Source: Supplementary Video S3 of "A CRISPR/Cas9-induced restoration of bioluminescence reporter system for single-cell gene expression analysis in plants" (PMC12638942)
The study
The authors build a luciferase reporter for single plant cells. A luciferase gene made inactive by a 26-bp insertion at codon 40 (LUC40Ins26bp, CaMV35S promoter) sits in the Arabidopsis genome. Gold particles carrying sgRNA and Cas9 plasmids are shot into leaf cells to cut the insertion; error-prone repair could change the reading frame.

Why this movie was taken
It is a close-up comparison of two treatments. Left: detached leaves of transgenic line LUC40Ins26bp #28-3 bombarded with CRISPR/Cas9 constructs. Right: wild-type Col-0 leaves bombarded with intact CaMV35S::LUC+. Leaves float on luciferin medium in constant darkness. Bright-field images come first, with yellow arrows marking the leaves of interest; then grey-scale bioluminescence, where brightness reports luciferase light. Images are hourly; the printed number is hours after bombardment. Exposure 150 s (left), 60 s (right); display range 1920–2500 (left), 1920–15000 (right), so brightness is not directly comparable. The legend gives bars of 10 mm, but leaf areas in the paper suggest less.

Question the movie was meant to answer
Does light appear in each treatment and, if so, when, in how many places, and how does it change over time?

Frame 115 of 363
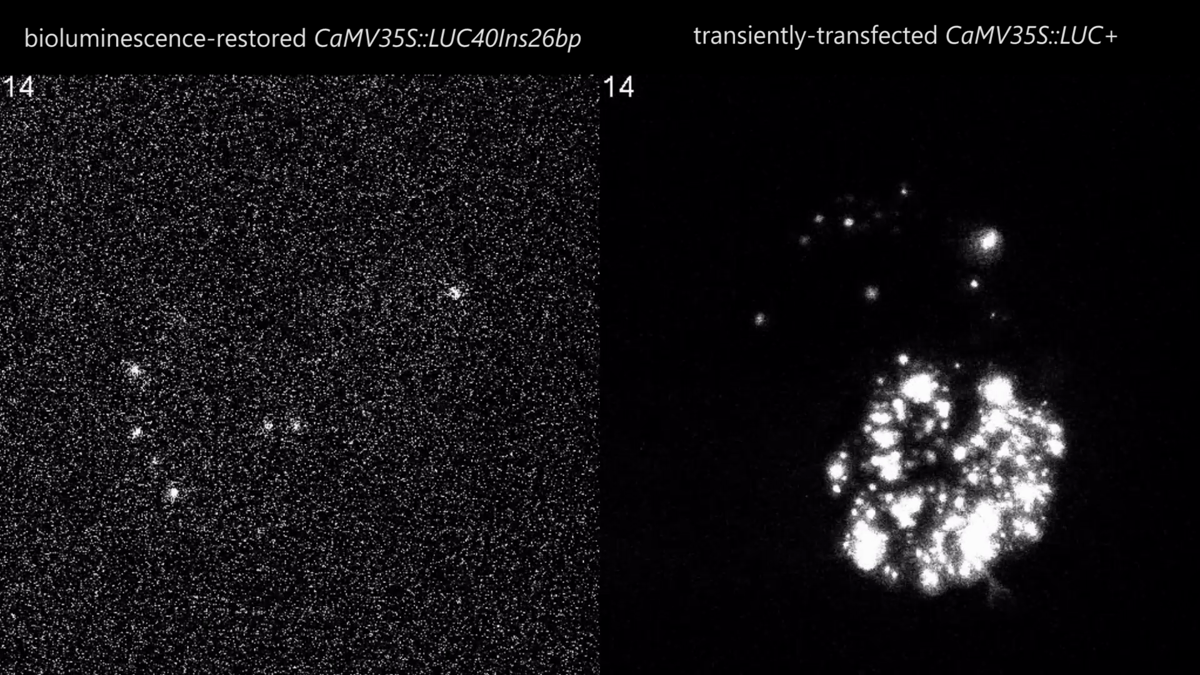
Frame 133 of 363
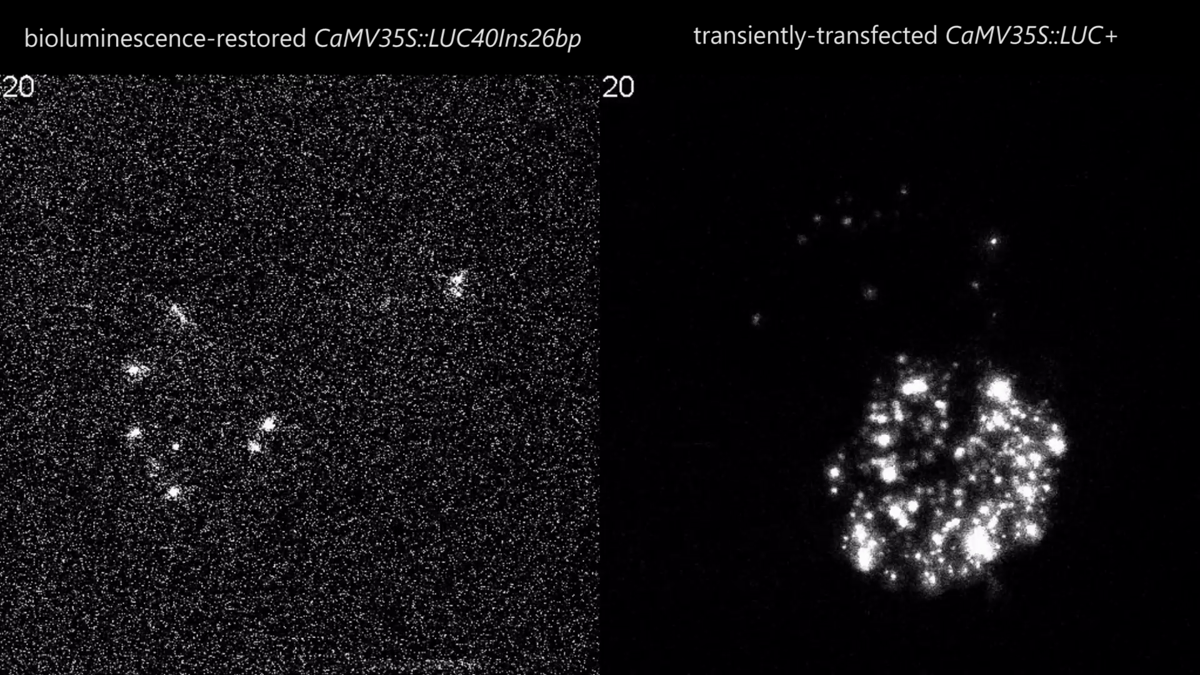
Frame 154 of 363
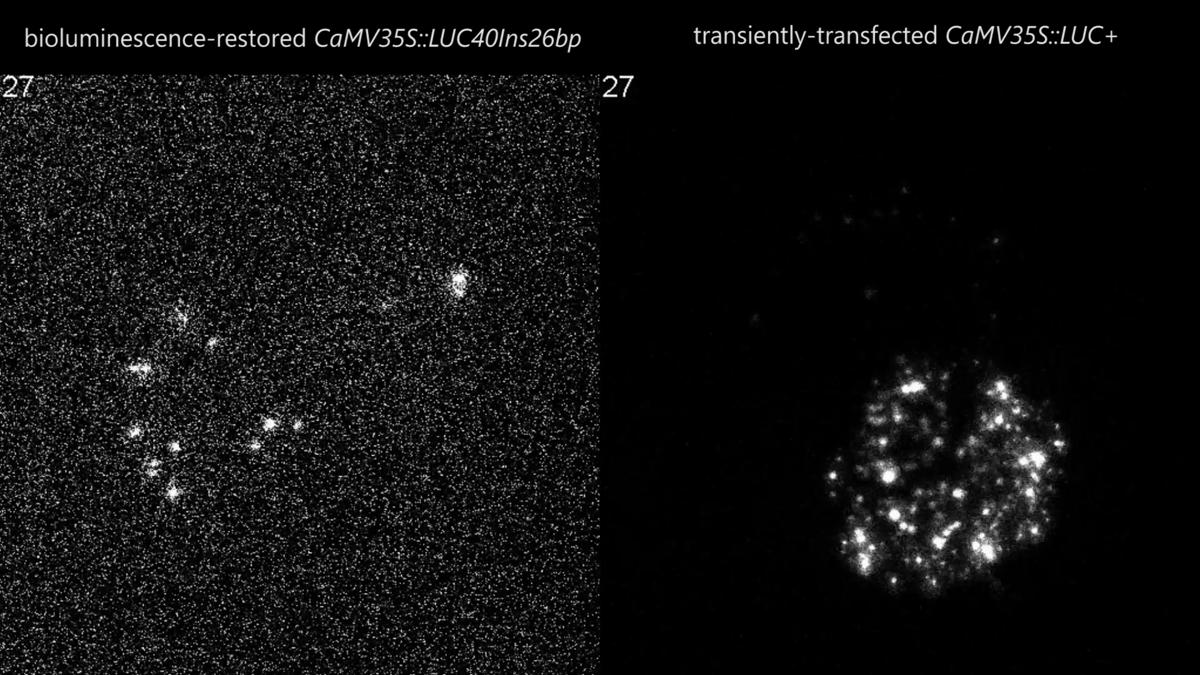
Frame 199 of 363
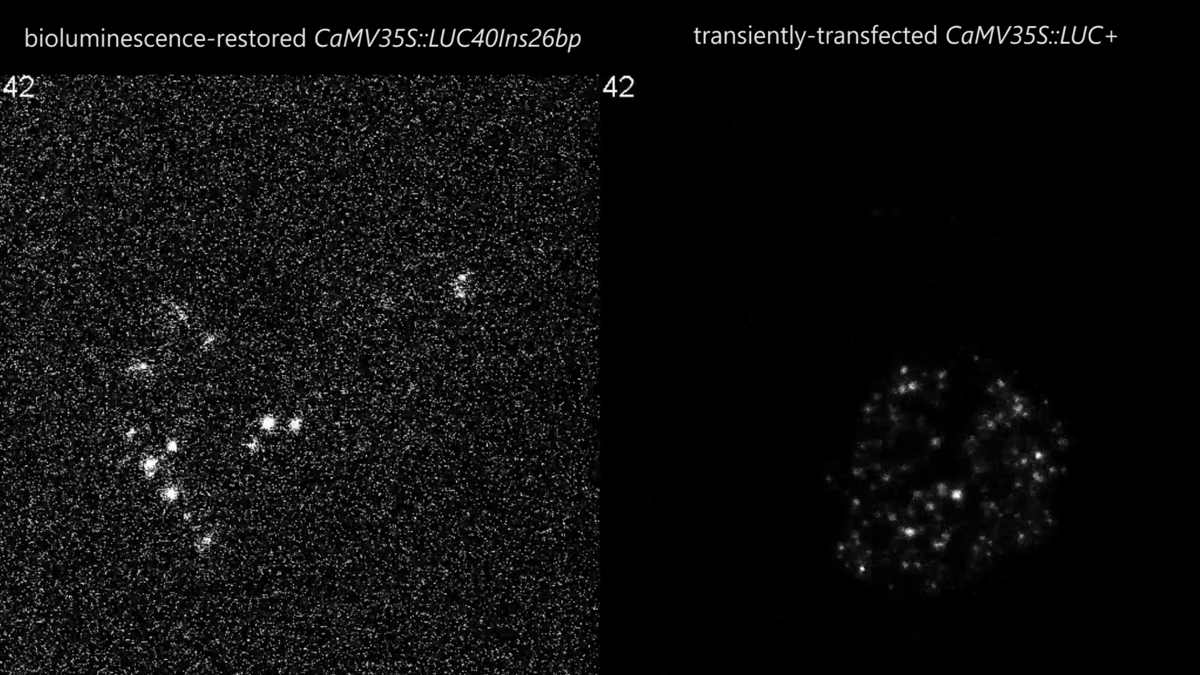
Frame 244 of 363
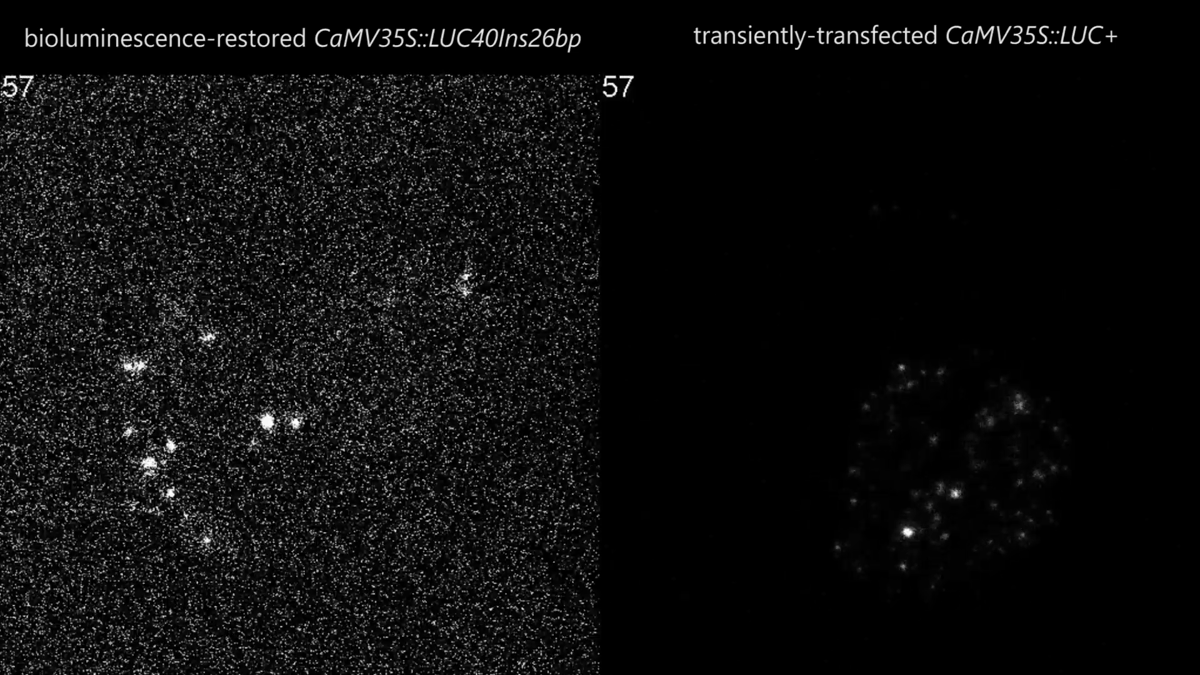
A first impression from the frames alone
One putatively edited cell goes dark and relights for days, surges on day 3, then dims. Seen: compact light at the same drifting position at 11–13 h, lost by 14 h, clear around 34 h and 54 h, near noise at 57 and 65 h, among the brightest sources at 72–90 h, weak by 96 h. Established: a repaired chromosomal sequence is not normally reversed, and firefly light also needs ATP, oxygen and luciferin. Inference: output from a fixed edit is strongly modulated in time, by transcription, ATP or luciferin access, or a second allele or neighbouring cell is repaired late. If so, brightness at one time point is a poor readout of whether a cell is edited.

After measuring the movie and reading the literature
One leaf spot flashes, dims, later brightens
One light spot in a gene-edited leaf (1 of 5 spots traced in this movie) flashed at 11-13 hours, stayed dim but not provably dark, and roughly tripled on day 3; this is most likely ordinary fluctuation of a kind the authors already plot for other cells, and its cause was not tested.

The claim concerns one source in one leaf. The tests that would settle it (raw images, a second luciferase, an ATP or luciferin probe, genotyping) cannot be run here, and an exact leaf-frame registration failed because the leaf deforms. So the light trace is seen; identity, editing and cause are not proved.

Seen: after following drift, the spot beside the midrib is absent for nine hours, reaches 88 display units at 12 h, falls to 12 at 14 h (blank SD 5.8) and averages 17 to 21 h: dim, about eight standard errors above zero, not dark. It recovers unevenly to about 50-70, drops to about 36 at 57-65 h, climbs from 41 to 124 between 67 and 71 h, holds near 130 to 90 h and declines. None of four other traced sources holds the day-3 rise, but two dip and rise briefly at 66-70 h, so a small shared change is possible. Clipping and saturation make ratios approximate.

One cell? Across the surge the centroid moves 0.4-0.6 pixel with an error of about 0.5, which favours one cell but does not exclude a close neighbour; the spot also widens. The dim light at 14-21 h cannot be placed, the vertical position steps 2.5+/-0.7 pixels near 29 h, and the early flash matches later positions only to about 1-1.5 pixels. At least one nonsense-guide control spot flashes near 11 h and fades, so the flash may be a background event.

Cause: untested. A second repair is not required, since 2 of 30 late-bright spots in never-edited Col-0 leaves also rise late (apertures not drift-corrected). In the single-cell movies about 5 of 13 and 1 of 14 automatic tracks rise at least threefold; none repeats the full sequence. The fast fall suggests substrate, energy or optics over transcription, but that rests on a remembered luciferase half-life and on clipped data.

Source paper: Fig. 4, which shows this experiment, counts only the arrowed leaf. Fig. 6c (7 cells) and Fig. S7 (3 spots) already plot asynchronous several-fold fluctuations with late surges, and the Discussion names transcription noise, luciferin, Mg, protons, ATP and oxygen. The nearest other opened paper shows 35S-driven fluctuation in single Arabidopsis cells (PMC5730595). What remains new is a single uncontrolled first-day flash and dim spell.

Conclusion: a real but ordinary case of known reporter fluctuation. That one time point may miss an edited cell is a reasonable caution, not a result shown here.

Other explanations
1. The early flash is a separate event (background, non-heritable light, or a neighbouring cell) and the lasting source is another cell: about 0.2. FOR: at least 1 early transient spot in the nonsense control; the paper says background spots of the unedited reporter (seen in duckweed) dampen quickly; early position fixed only to 1-1.5 px. AGAINST: coincidence needed on a leaf with about 3 sources. Untested.

2. A late second repair in the same cell makes the day-3 surge: about 0.1. FOR: step of about 3x, then an 18-h plateau, same position. AGAINST: paper reports most restoration by 24 h and estimates 94% of restored cells have one repaired chromosome; T falls again at h91-96; unedited cells also rise late. Genotyping is the missing test.

3. A neighbouring cell lights at h69: about 0.1. FOR: wider spot. AGAINST: small centroid step; but a neighbour within about 1-2 px is not excluded given the error.

4. Noise or display artefact for the whole record: <0.02 (blank apertures flat; 0 of 4 others show the sustained rise).

5. Optics or luciferin access (source beside midrib, vein glow appears late; shared h66-70 wobble in B and J): possible contributor, not separable.

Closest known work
Nearest: PMC12638942, the source paper (opened). Same: edited cells fluctuate several-fold asynchronously; the same physiological explanations; late-appearing spots. Differs: other leaves, constant light, from day 2 on. What is left as new: one uncontrolled example (1 cell) of an early flash and dim spell in the first day.

PMC5730595 (passages opened): 35S-driven nuclear marker in single Arabidopsis leaf cells fluctuates between 3-h intervals (393 cells). Differs: fluorescent protein, hours not days.

PMC12235419 (passages opened): light from constitutive luciferase in duckweed can vary with cell conditions after transcription. Differs: circadian rhythm, not irregular surges.

PMC11178868 (search abstract only, not opened): 72-h indel time course in tomato protoplasts; relevant to late repair, no light traces.

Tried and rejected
- Global gain or exposure change as cause of the sustained surge: rejected (0 of 4 other sources hold it), though B and J wobble at h66-70.
- Noise: rejected by blank apertures.
- 'Goes dark' and 'h57 near noise': not supported.
- Leaf-frame registration from the second source pair: did not succeed; leaf deforms.
- S2 spot tracks: unreliable because of leaf drift, vein glow and h1 leaf glow; local peaks also occurred in the gRNA-only and Cas9-only panels, so they only show that transient spots can appear.
- Four S4 tracks near y=138 are the printed time label and were dropped from the count.
- Searches for plant transcriptional bursting found nothing close; one guessed PMC id was irrelevant.

